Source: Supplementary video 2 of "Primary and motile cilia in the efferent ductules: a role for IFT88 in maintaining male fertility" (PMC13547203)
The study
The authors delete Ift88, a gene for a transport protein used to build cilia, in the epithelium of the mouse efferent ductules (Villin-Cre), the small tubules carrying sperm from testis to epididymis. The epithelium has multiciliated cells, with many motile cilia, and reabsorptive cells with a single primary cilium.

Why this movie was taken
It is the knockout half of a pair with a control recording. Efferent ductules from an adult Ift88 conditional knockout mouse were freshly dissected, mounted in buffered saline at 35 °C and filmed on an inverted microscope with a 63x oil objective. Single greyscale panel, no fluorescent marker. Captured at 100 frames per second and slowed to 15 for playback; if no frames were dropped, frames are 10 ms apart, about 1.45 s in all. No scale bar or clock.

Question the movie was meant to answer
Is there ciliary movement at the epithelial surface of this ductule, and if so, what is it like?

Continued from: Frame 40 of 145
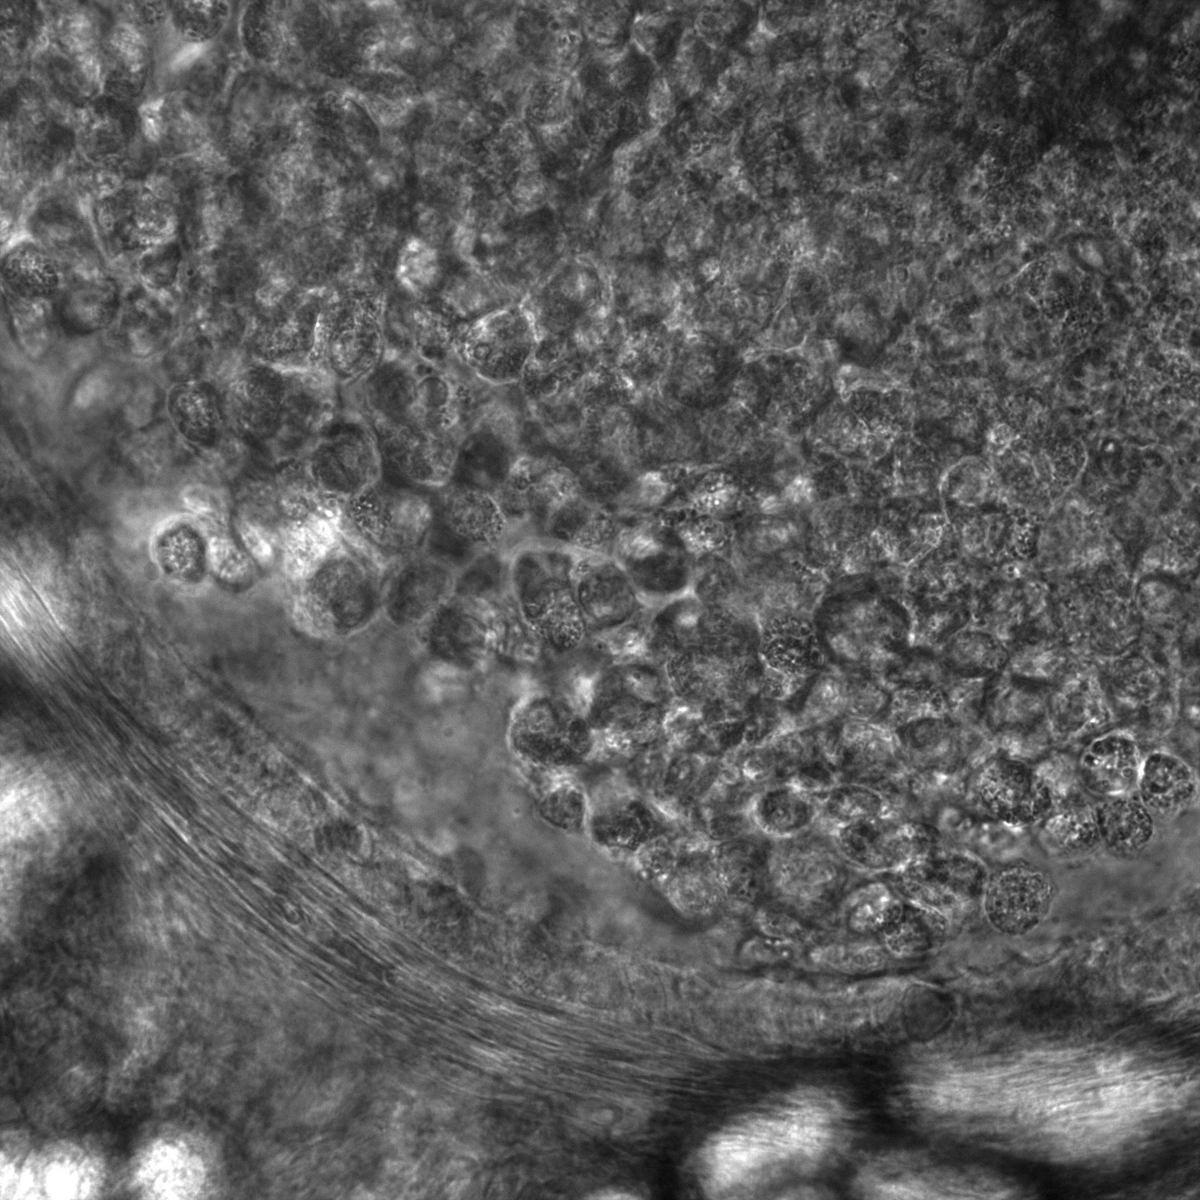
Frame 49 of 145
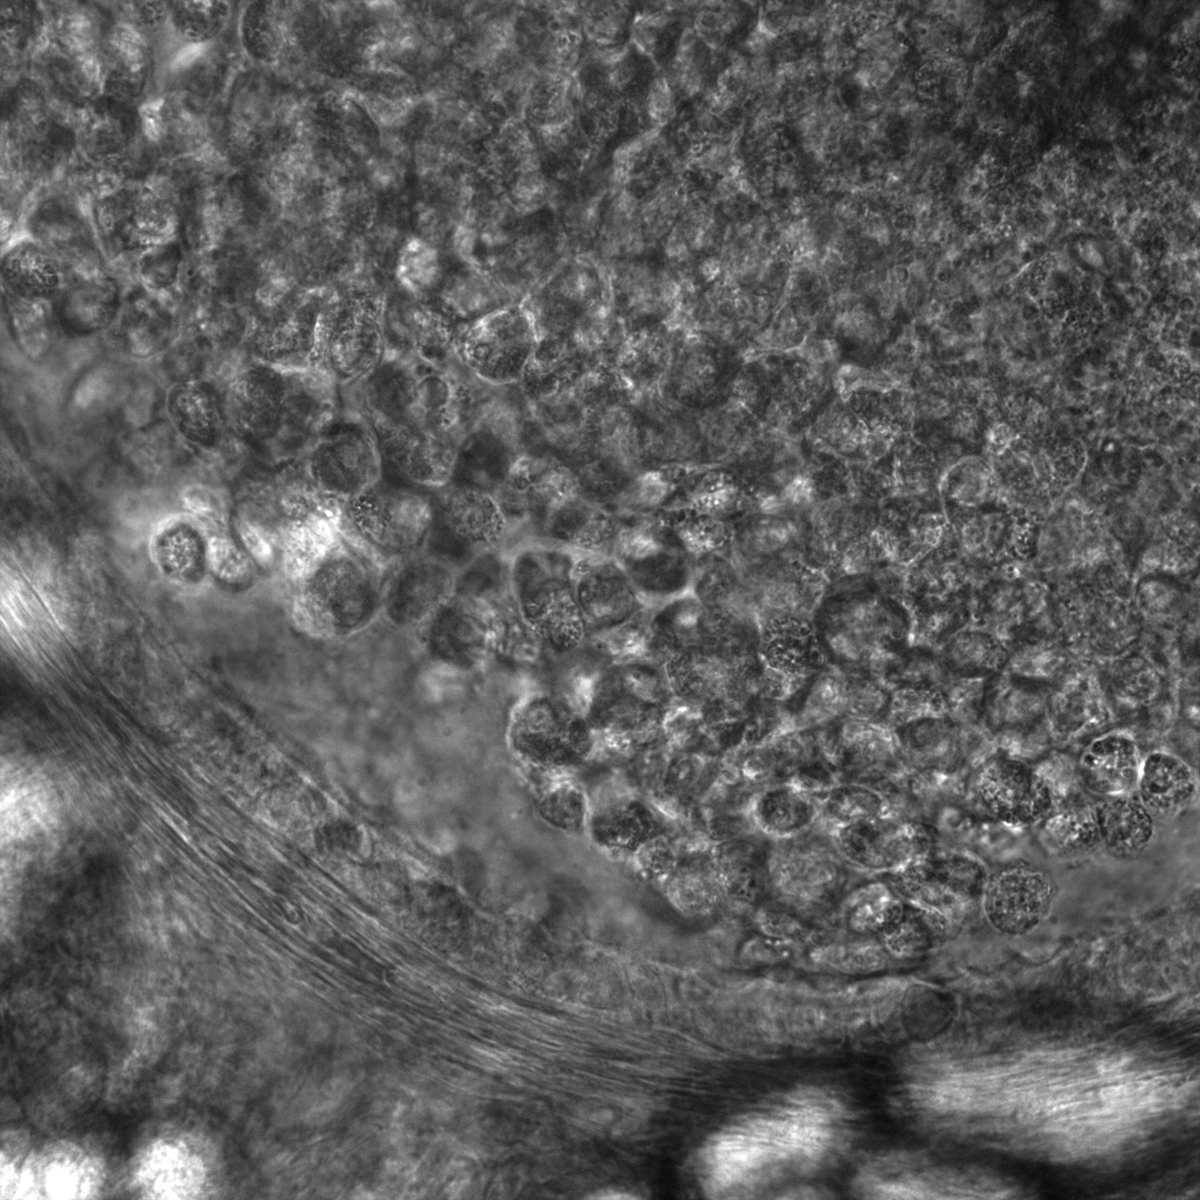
The epithelium stays quiet along its visible apical edge over these 90 ms, about half a beat to one and a half beats at control rates. The striped body keeps the same bands, in the same places and as sharply resolved as the tissue beside it. Cilia bending toward or away from the viewer would blur and sharpen the bands even if the body stayed put, so this kind of bending is not seen either.

The particles in the cleft show what movement is possible here: the ringed speck makes sideways excursions of about a third of its width and comes back. Such back-and-forth without a steady rhythm or shared direction is expected of thermal motion. In normal mouse efferent ductules, cilia whip in varying directions and make turbulence that keeps sperm suspended (PMC8182409). This fluid shows no such turbulence, which fits a surface without working cilia. The luminal cells keep their contacts.

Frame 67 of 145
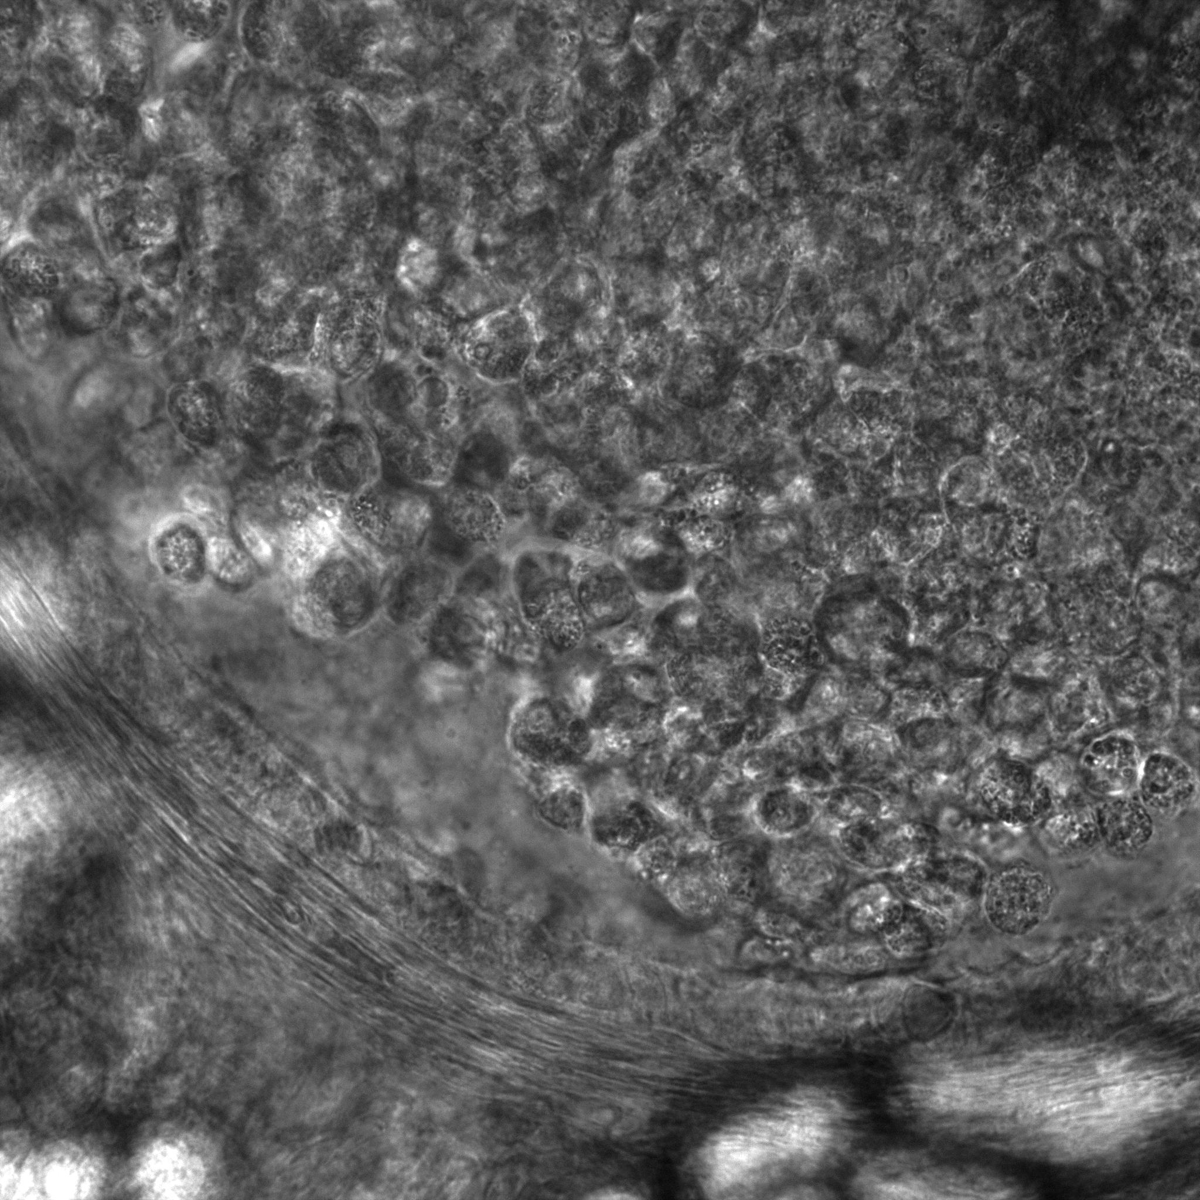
The epithelium keeps the same state over these 180 ms, about one to three beats at control rates: no sweeping fringe appears along its visible apical edge. The striped body, its pale rim, the adjoining cell borders and the wall fibres all hold still together. With about two thirds of a second now covered, a tuft between strokes is an unlikely explanation for the body's stillness. A structure that does not beat is more likely, whether immotile cilia or something else.

Movement is confined to the lumen. The ringed speck in the cleft drifts by about two fifths of its width while other particles take different paths, and one loosely attached granular cell at the cleft edge creeps very slightly. None of this is rhythmic or shared in direction, as a ciliary current would be. The packed luminal cells otherwise keep their positions, so nothing visibly stirs or transports them.

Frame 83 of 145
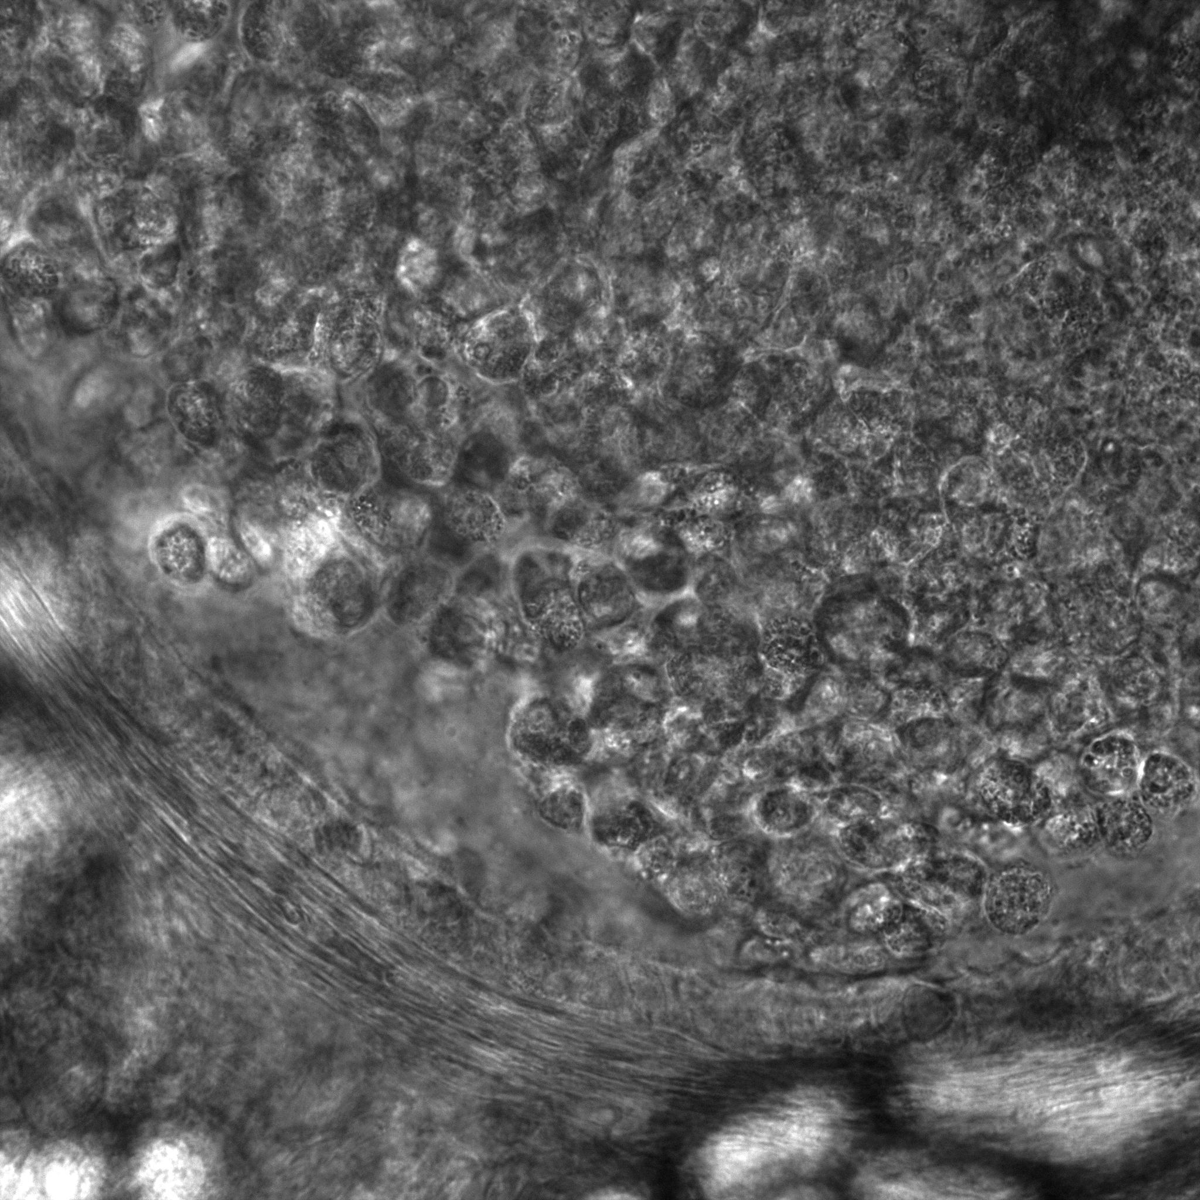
The epithelium shows no new behaviour over these 160 ms, about one to three beats at control rates. No fringe sweeps along its visible apical edge, and the striped body with its pale rim stays as still as the wall fibres.

The ringed speck in the cleft is a useful tracer. It has kept shifting against the fixed tissue by fractions of its own width, sharpening and blurring as it changes depth, so it is a real particle suspended in liquid. Other specks beside it wander too, each on its own path, and their average displacement is indistinguishable from zero. The luminal fluid is therefore free enough to show a current, and none is there. That makes the absence of flow firmer evidence than the crowded cells, which a weak current might not move. It fits an epithelium without working cilia in this plane.

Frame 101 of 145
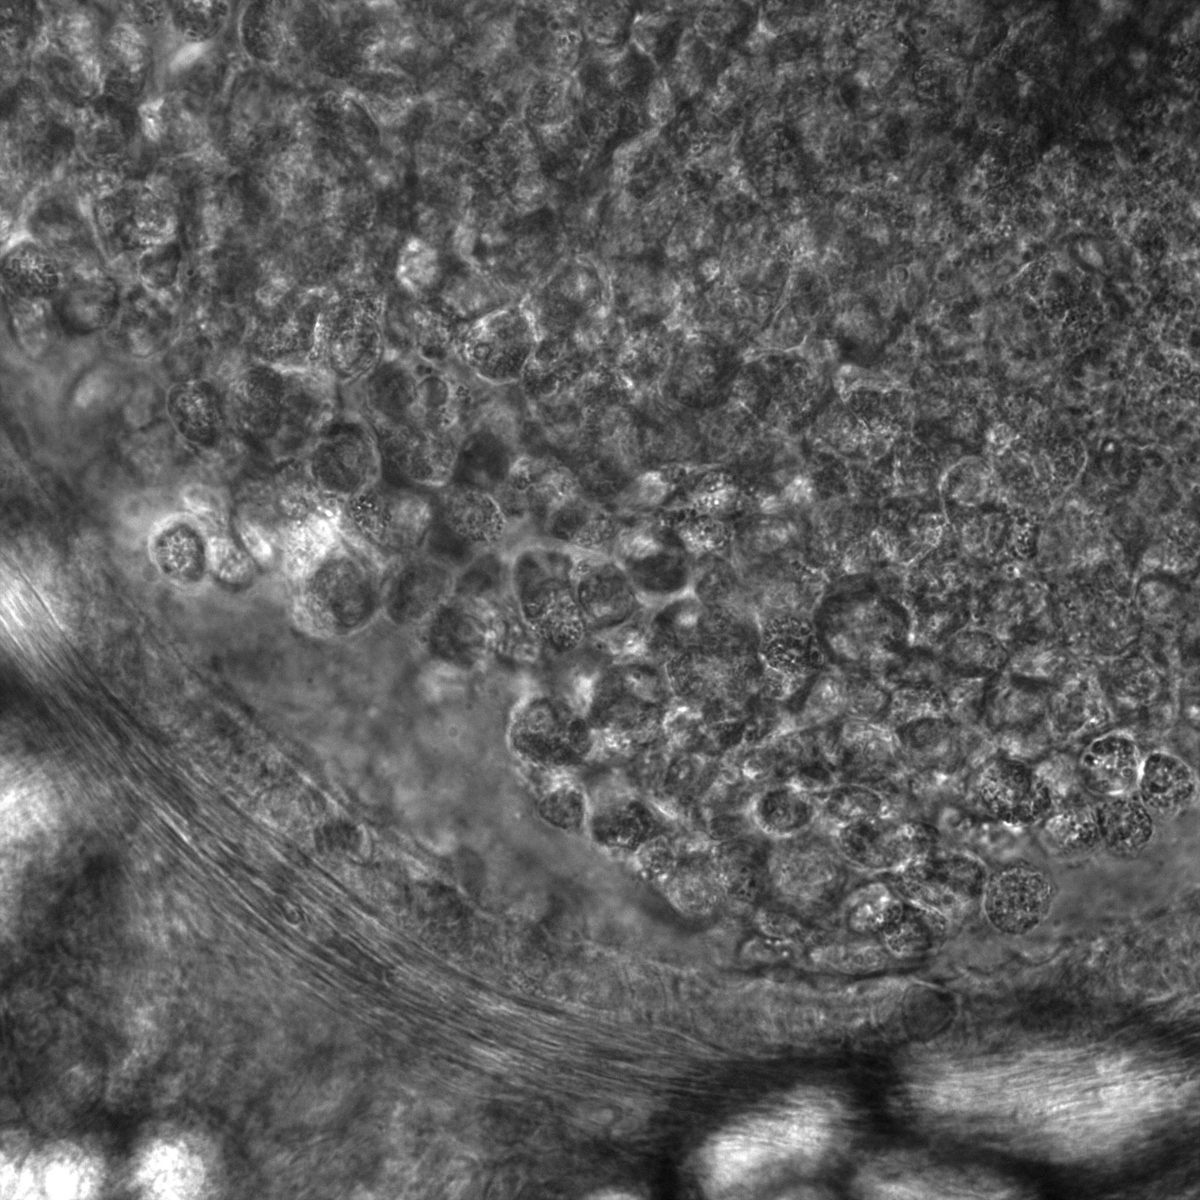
The epithelium stays in the same state over these 180 ms, about one to three beats at control rates: no fringe sweeps along its visible apical edge, and the striped body does not change. With about a second now covered, a pause between strokes is a poor explanation for the quiet edge. Few or no working motile cilia in this focal plane is more likely.

The control recording makes the contrast clear. There, several tufts along each wall beat vigorously and make the nearby luminal fluid flicker with them. This wall also looks different: at the same stated magnification its epithelium is only about a third as thick as the control's tall columnar cells. Dilation by blocked outflow could stretch a lining like this, and dilated ductules are reported in mice whose efferent-ductule cilia fail to form (PMC8182409). A different level of the ductule or an oblique view could also explain it. The packed luminal cells keep their neighbours and the cleft particles only jitter.

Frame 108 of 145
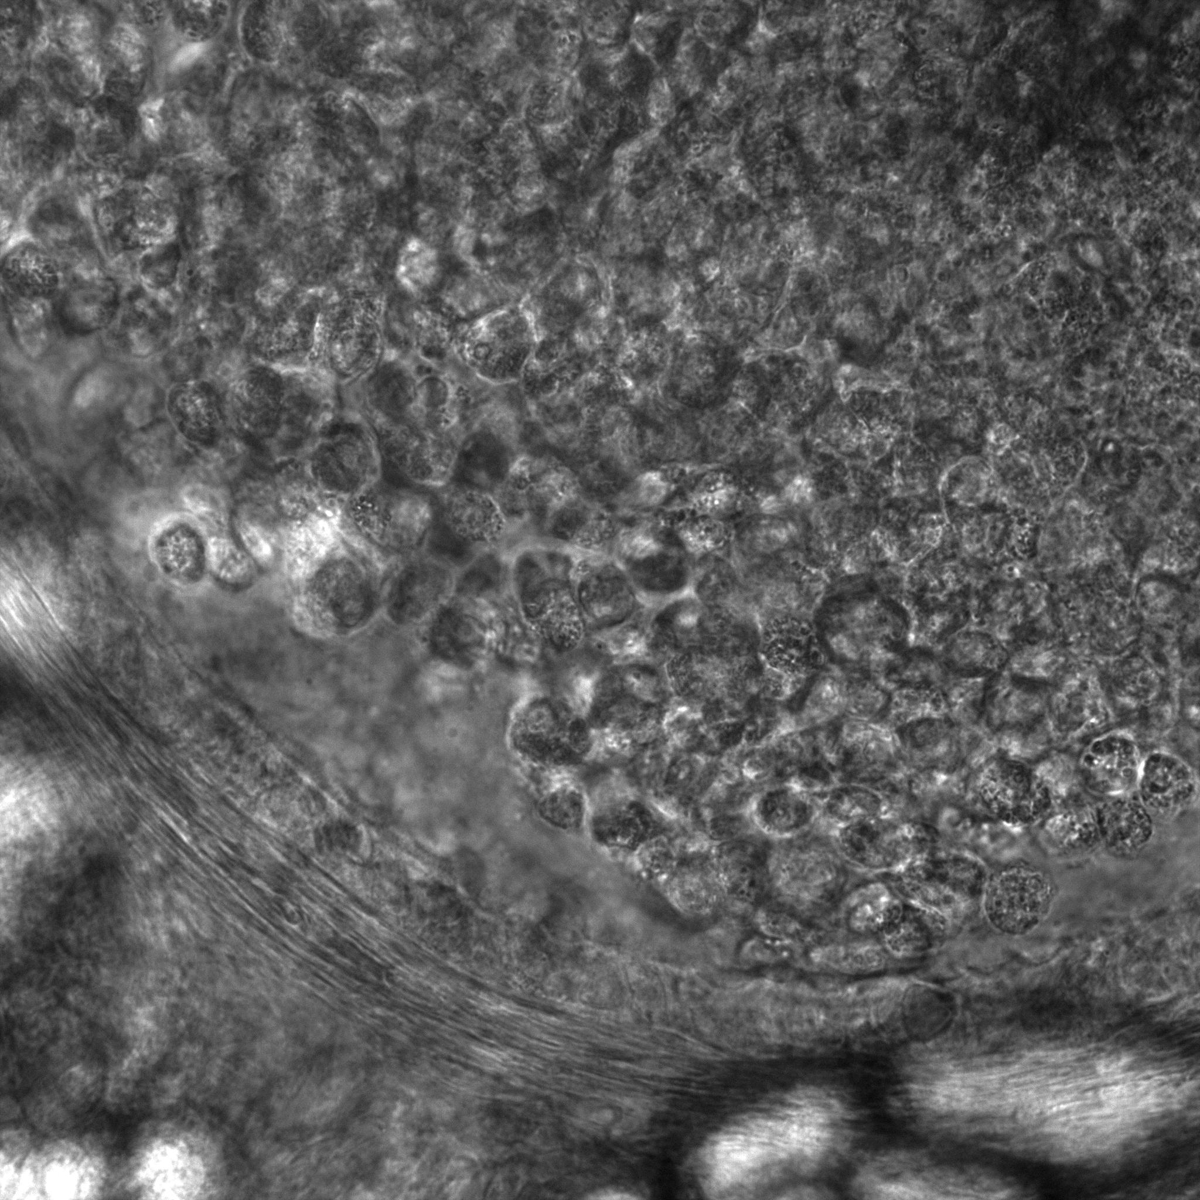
The epithelium did not visibly change state over these 70 ms, about a third of a beat to one beat at control rates: no fringe sweeps along its visible apical edge, the striped body stays fixed, and the packed luminal cells keep their contacts.

Two kinds of defect could leave a lining this quiet. Cilia may be missing or too short to see, or they may be present but unable to beat. IFT88 is needed to build motile as well as primary cilia, and losing it reduces airway cilia in mice (PMC12835542), so missing or stunted cilia is the likelier case. Without visible cilia to watch, the frames cannot separate the two. Nothing here reports on dynein, because no structure is seen bending. The cleft particles still jitter by small fractions of their width, which shows only that the fluid is liquid.

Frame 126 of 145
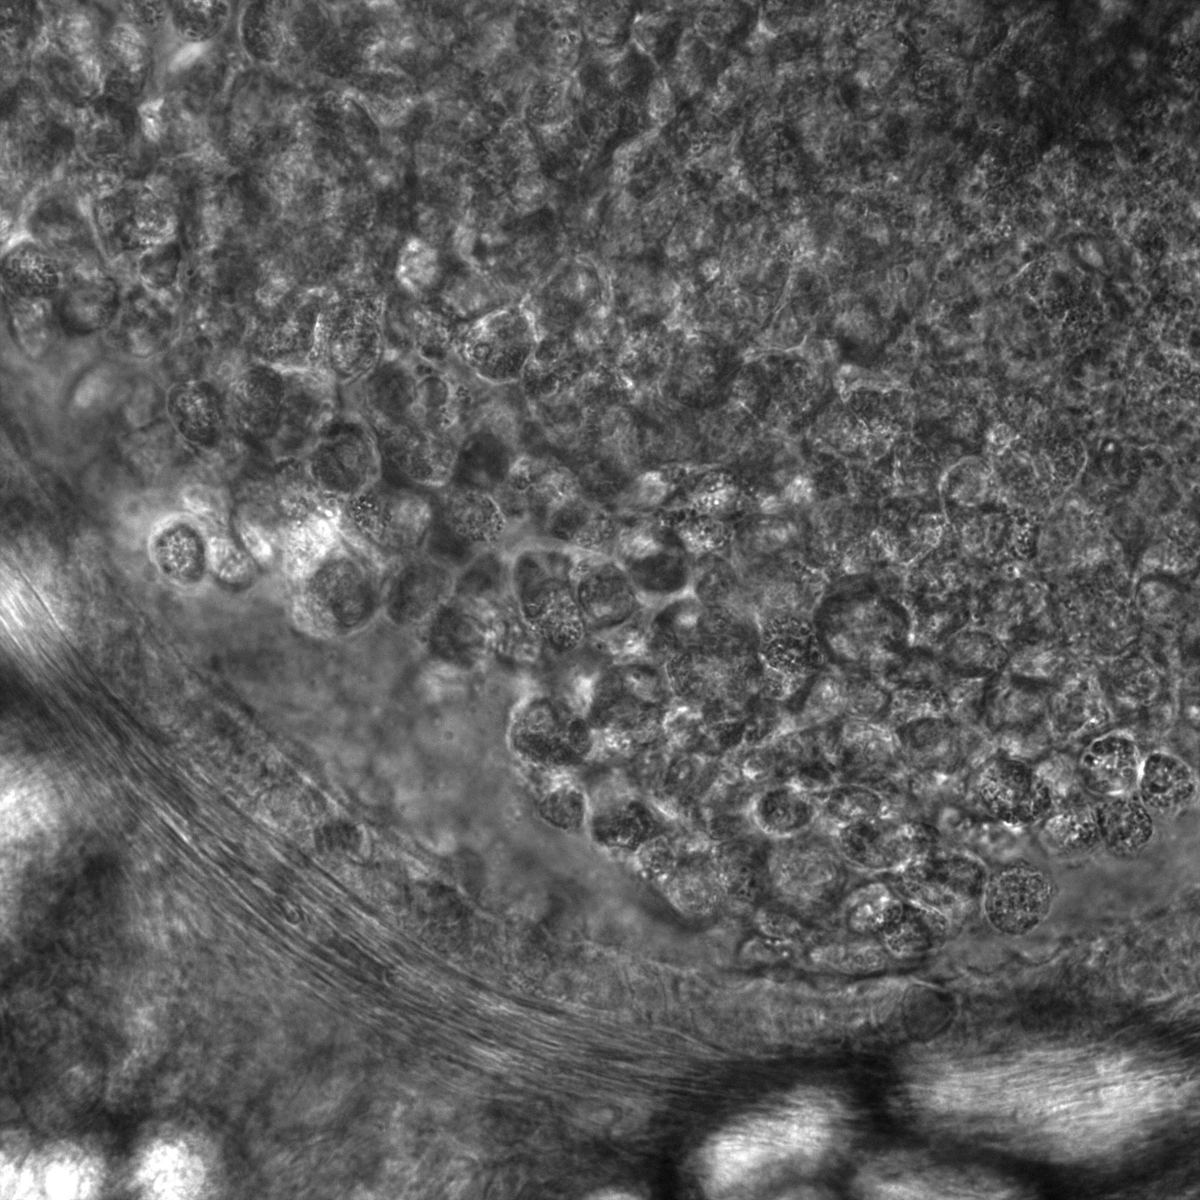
The epithelium stays in the same state over these 180 ms, about one to three beats at control rates. No fringe sweeps along its visible apical edge, and the packed luminal cells keep their outlines and contacts, so I can detect no transport.

The striped body again keeps its bands, its rim and its place, and over about 1.25 s it has neither bent nor extended into the lumen. It could still be a pocket of immotile cilia: in efferent ductules of mice lacking miR-34 and miR-449, which form few normal multiciliated cells, some ciliary staining stays within cells and does not protrude into the lumen (PMC8182409). That is only an analogy, since nothing here identifies the bands as cilia. In the cleft, the ringed speck moves by about half its width during this interval, one of its larger wanderings, without the other particles following it. A current would have carried them together.

